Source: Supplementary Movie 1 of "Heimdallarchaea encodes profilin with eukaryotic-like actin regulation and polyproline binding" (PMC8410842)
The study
The authors study profilin, a small actin-binding protein, from the Asgard archaeon Heimdallarchaeota LC3 (heimProfilin), and test what it does to actin in vitro with purified proteins. There are no cells in this movie.

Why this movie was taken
To compare rabbit actin polymerization with different profilins. Rabbit actin, a small fraction carrying Alexa Fluor 568 and a small fraction biotin (to hold it on the coated slide), was mixed with polymerization buffer and 100 µM profilin, then imaged by time-resolved TIRF microscopy. Eight labelled panels, left to right: no profilin; heimProfilin; dN-heimProfilin (N-terminal residues 1–23 removed); heimProfilin with single alanine changes G63A, F95A, L134A, G104A; thorProfilin (from a Thorarchaeota). Labelled actin appears dark on a light background. For display, the median of the 6 frames before the clip was subtracted and a 3 × 3 median filter applied. 21 frames, 0.5 s apart; printed clock 0.0 to 10.0 s. Scale bar 10 µm.

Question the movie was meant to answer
How does labelled actin change over time in each panel, and does this differ between the profilins?

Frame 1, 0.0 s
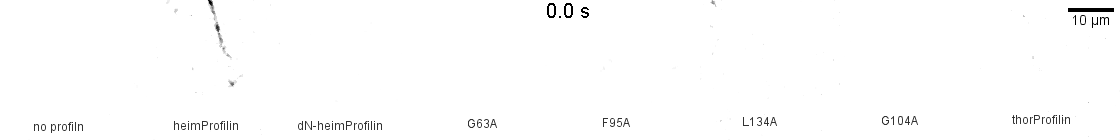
Rabbit actin is assembling from purified monomers in the presence of different profilins. In polymerization buffer, ATP-actin monomers must first form small, unstable nuclei, the slow step, and then filaments elongate, faster at the barbed end. Eukaryotic profilins shield the monomer's barbed face, which suppresses spontaneous nucleation but still allows barbed-end growth (PMC6867828). Whether a large excess also slows that growth is less clear; one single-filament study cites no effect of free profilin up to 100 µM (PMC3181223). The experiment asks how an Asgard profilin acts on an actin so distant from its own, and whether its N-terminal extension, a flexible tail whose loss leaves the fold intact (PMC7522288), or single residues matter. The alanine changes probably test actin-binding or structural sites.

At 0.0 s, the heimProfilin panel already holds an elongated actin structure, with at least 12–14 µm visible before the panel edge cuts it off, uneven along its length and with a separate spot beyond its lower end. It could be a filament, a bundle or a string of short pieces. L134A has one small speck at the panel edge and a few faint puncta; the other panels are nearly empty.

Because the earlier median was subtracted, actin already present and stationary is erased, so an empty panel does not mean absent filaments. The heimProfilin structure has therefore recently arrived, moved, thickened or grown, and one frame cannot show a profilin effect.

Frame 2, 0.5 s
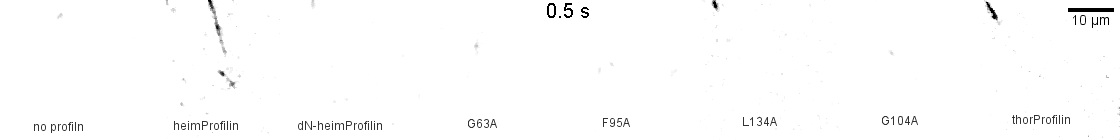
Labelled actin is now appearing at the surface in several panels. With thorProfilin, a dense rod about 5–6 µm long appears within half a second, where nothing was visible at 0.0 s. In L134A, the speck at the panel edge becomes a denser patch about 2 µm long, and with dN a faint streak appears at the edge. All three touch the edge of the cropped field, so they may be the ends of longer structures extending into view.

Barbed ends add roughly ten subunits per second per µM of free actin, about 0.03 µm/s, so at usual in vitro concentrations elongation would give only tens of nanometres in this time. If the printed clock is real, the rod is probably a preformed filament or small bundle that settled from solution, perhaps caught through biotin, or swung into the evanescent field. If the frames are really further apart in time, end growth remains possible; one interval cannot decide.

With heimProfilin, the long structure keeps its position, so it is probably attached, and the spot below it has gained a short adjoining segment, about 5 µm together. The no-profilin, G63A, F95A and G104A panels show only faint specks. Profilin effects cannot yet be separated from chance arrivals.

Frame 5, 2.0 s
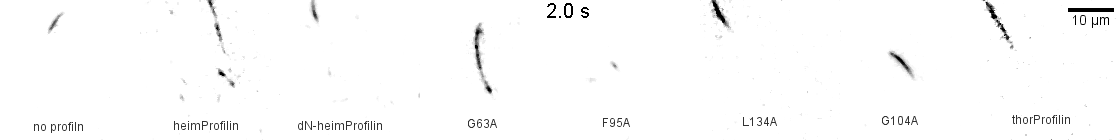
Labelled actin is lengthening at the surface in most panels, mostly from one end, in additions that leave earlier parts in place. With thorProfilin the rod roughly doubles to about 12–13 µm, L134A goes from about 2 to 8 µm, and faint specks in the no-profilin, dN and G104A panels become curved segments of about 5–8 µm. The thorProfilin, L134A and dN structures advance inward from the panel edge, so those lengths are minimum values.

By the printed clock this is roughly 1–9 µm/s, from tens to over a hundred times ordinary barbed-end elongation at 1 µM actin. Even the ceiling reported for growth from saturating profilin-actin, about 500 subunits per second or 1.4 µm/s (PMC6867828), is exceeded in most panels. So either filaments or bundles also lie down progressively into the evanescent field or join end to end, or the frames are further apart in time than the clock says. G63A best supports landing or joining: it reaches about 16 µm in jumps, with a distal segment appearing beyond a faint gap that then fills.

The heimProfilin structure does not lengthen, and F95A keeps only a small speck. Suppressed elongation could explain heimProfilin, but one pre-existing structure cannot show it.

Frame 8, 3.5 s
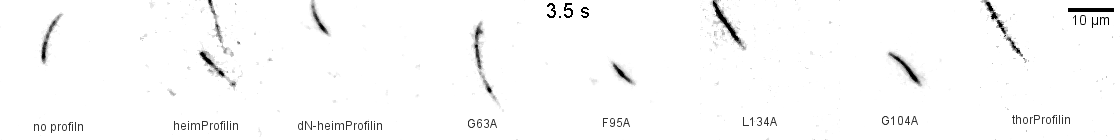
Actin lengthens in almost every panel, mostly from one end of each structure while the older part stays put. Without profilin it goes from about 5 to 12 µm at its lower end. With L134A it goes from about 8 to 13 µm, most of it in one half-second jump; G63A, dN, G104A and thorProfilin gain roughly 2–4 µm.

F95A actin now assembles too, its speck becoming a rod of about 7 µm, so this mutant does not block assembly. With heimProfilin, the lower segment reaches about 12 µm. Its new stretch appears faintly, then darkens without further lengthening, as expected if a filament lies down into the evanescent field or others bundle onto it. The upper structure hardly changes. Shafts behind advancing tips also grow denser, about threefold near the older end with dN, so some actin probably settles or bundles alongside existing filaments.

One-sided extension along a continuing curve resembles barbed-end growth, but 1–4 µm/s by the printed clock is far too fast for ordinary elongation. Unless that clock is compressed, progressive landing or annealing must contribute. With one or two structures per panel, the profilins cannot be ranked.

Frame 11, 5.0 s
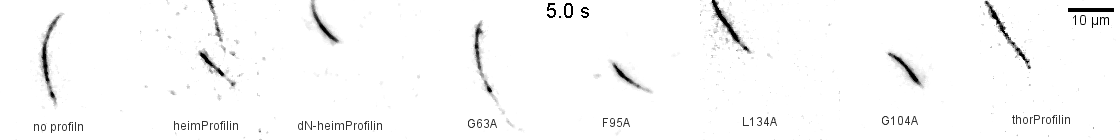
Actin extension now differs between panels. Without profilin, actin keeps lengthening at the same lower end, from about 12 to 21 µm in uneven steps. G63A advances almost as far, with roughly 7 µm of faint, broken actin reaching beyond its dense distal spot. F95A gains about 4 µm and dN about 2–3 µm, also from the end that was already advancing. ThorProfilin and L134A add only about 1–2 µm, and neither G104A nor either heimProfilin structure lengthens clearly. Specks around heimProfilin come and go, as they have since the first frames, while the structures stay.

The leading no-profilin stretch has a dense spot beyond a fainter gap, as expected if a filament touches down unevenly or a short piece joins. However, repeated one-ended extension in several panels fits barbed-end growth better than chance landing; the main objection is the roughly 6 µm/s implied by the printed clock.

The stalled wild-type structures would fit heimProfilin limiting monomer addition, with F95A impairing that effect. Surface contact or a blocked end could do the same, and each panel has only one or two structures.

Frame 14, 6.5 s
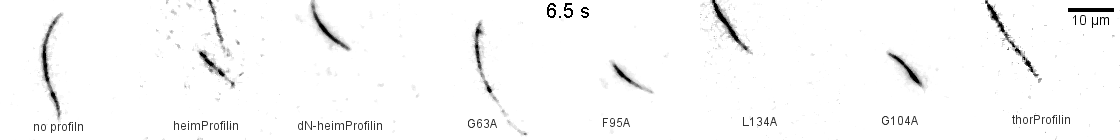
Actin extension now separates the panels more clearly, and always at an end that was already advancing. Without profilin, the leading end gains about 3 µm but slows with each half-second. The gap behind it stays fainter while the dense spot persists, so that spot probably marks a joined piece or a better-anchored stretch. With dN-heimProfilin, actin gains about 2.5 µm steadily. G63A reaches a similar distance in one faint, broken step, then stalls near the panel edge and partly fills in, as if touching down unevenly.

With thorProfilin, extension resumes by 3–4 µm, so its earlier slowing was a pause, not a stop. F95A, L134A, G104A and heimProfilin structures gain no clear length. F95A's stall weakens my suggestion that this mutation relieves inhibition.

Continued growth with dN beside stalled heimProfilin would fit a role for the N-terminal extension in restraining assembly, but pauses, anchoring and single structures make this tentative.

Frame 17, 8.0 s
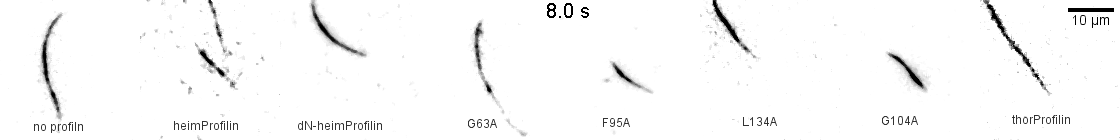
Actin without profilin has now stopped lengthening, so a stalled end can no longer be read as a sign of inhibition. Its leading end holds position through all three intervals, and the paler stretch behind the dense spot keeps the same strength, so this filament or bundle has also stopped thickening there. This weakens my contrast between growing dN actin and stalled heimProfilin.

Only two structures clearly extend. With dN-heimProfilin, actin gains about 4 µm at the same end, in uneven half-second steps. With thorProfilin it gains about 4 µm, mostly in one jump between 7.0 and 7.5 s. A break in its shaft at 7.0 s closes again by 7.5 s, more like a weakly anchored stretch leaving and re-entering the evanescent field than severing and repair.

L134A and G104A each add perhaps 1 µm at the tip. HeimProfilin, G63A and F95A structures gain no clear length, but beside the lower heimProfilin structure a separate rod of about 3 µm appears at 7.0 s and is reduced to puncta by 7.5 s, as a short, loosely held filament would. Extension is thus possible with either dN-heimProfilin or thorProfilin present, but intermittent pauses prevent ranking.

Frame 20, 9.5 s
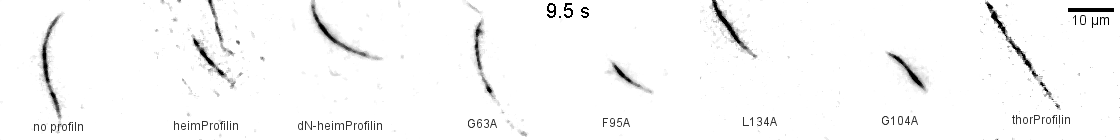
Actin with wild-type heimProfilin is lengthening again, so its stall was a pause and not a block. The upper end of the lower structure gains roughly 2–3 µm, mostly between 8.5 and 9.0 s, where only a faint tip had been. Two neighbouring puncta show as a single rod of about 3 µm at 9.0 s, then fade. A similar rod appeared in the same place at 7.0 s, so this is probably one loosely held short filament dipping in and out of the evanescent field rather than a new assembly. The other structure's bent tip, seen on and off since the start, shows more continuously. Landing or joining of short pieces explains the sudden gain better than monomer addition alone, though the pieces could also be one filament unevenly touching down.

With dN-heimProfilin, actin gains about 3–4 µm, still advancing by smaller amounts at 9.5 s. With thorProfilin it gains about 3 µm, mostly in the same step as heimProfilin, then stops. Actin without profilin and with F95A, L134A or G104A holds its length. With G63A, a faint, oblique segment of about 3 µm appears beyond its older end, in the last frame, separated from the shaft by a gap.

Pausing thus occurs with and without profilin, and polymerization is not fully blocked by any of them.

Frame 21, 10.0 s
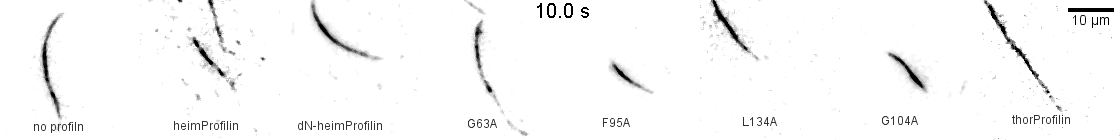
Actin with G63A shows the clearest change: the faint oblique segment that appeared at 9.5 s lengthens from about 3 to 5 µm and darkens, its far end now reaching the panel edge. It still ends 1–2 µm short of the older end of the shaft and lies out of line with it. It is therefore probably a separate filament settling onto the surface, or growing there, rather than subunits added to that end. The pale stretch at the opposite, leading end looks more continuous without advancing, but its signal has flickered this much before, consistent with loosely held actin moving within the evanescent field.

With heimProfilin, short pieces of about 1 µm still surround both structures, and neither clearly lengthens. ThorProfilin actin gains at most about 1 µm, and dN actin has now stopped too; the remaining panels hold their lengths.

Over the clip, labelled actin forms elongated structures in every panel, so no profilin here abolishes assembly. HeimProfilin's many short pieces could reflect altered nucleation, fragmentation or capture. Without replicate fields and single-filament growth rates, the movie cannot rank the variants or assign a function to a residue.

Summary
Rabbit actin assembles by slow nucleation and then faster elongation, mainly at barbed ends. Known profilins shield the monomer's barbed face, which limits nucleation (PMC6867828); whether large excess slows growth is less clear. At 0.0 s only heimProfilin shows a clear elongated structure, but median subtraction hides stationary actin that was already present. By 2.0 s every panel except F95A holds an elongated structure. By 5.0 s F95A has one too, and actin without profilin has lengthened to about 21 µm, from one end. After about 6.5 s actin without profilin stops extending, while actin with dN-heimProfilin and thorProfilin continues until about 9–9.5 s, averaging near 2 µm/s by the printed clock despite uneven steps. By 10.0 s actin reaches roughly 20–30 µm without profilin and with dN, G63A and thorProfilin, about 17 µm with L134A, about 14 and 15–18 µm in the two heimProfilin structures, and about 11–12 µm with F95A and G104A. These rates exceed even the roughly 500 subunits per second (1.4 µm/s) reported for saturating profilin-actin (PMC6867828). Landing, joining or bundling therefore probably contributes, unless the clock does not represent real elapsed time.

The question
The movie answers this partly. Labelled actin forms elongated structures in every panel, so no profilin here abolishes assembly. The panels do differ. Between 2.0 and 10.0 s, actin gains most without profilin and with dN, G63A and thorProfilin (about 12–19 µm each). With wild-type heimProfilin one structure barely lengthens, the other gains in two jumps, and both are ragged and surrounded by short pieces. The smooth, longer dN structure fits a role for residues 1–23, a flexible tail whose loss leaves the fold intact (PMC7522288), in altering assembly. F95A and G104A structures stay short, so not every mutant resembles the no-profilin control. One or two structures per panel, structures cut by panel edges (heimProfilin, dN, L134A, thorProfilin) and subtracted background prevent ranking the profilins or assigning residue functions.

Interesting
1. Short actin pieces, about 1 µm long, surround the heimProfilin structures from the first frames, far more prominently than with dN or without profilin. About half are gone or moved by the next frame, so they mostly come and go rather than accumulate. HeimProfilin could promote short filaments, fragmentation or aggregation, perhaps through its N-terminal extension. I am moderately sure of the difference, since display contrast may differ between panels, and unsure of the cause. Counting pieces across replicate fields at matched contrast, with a heimProfilin concentration series and two-colour preformed filaments, would separate these.

2. Actin advances mostly from one end, even without profilin, and with dN and thorProfilin its length rises almost linearly for most of the clip. This favours barbed-end growth, with intermittent surface contact or end-to-end joining adding jumps; shafts also thicken behind the tip, as if actin settles or bundles there. I am confident of the pattern, not the mechanism. Capping protein, polarity-marked seeds and unsubtracted movies with verified timing would test it.

3. G104A actin gains only about 2 µm after 2.5 s, and F95A actin almost nothing after 5.0 s. The mutants could retain inhibition, or these ends could simply be stuck or depleted of partners. Confidence is low, since actin without profilin also stalls. Single-filament growth rates and binding affinities for monomeric actin would decide.

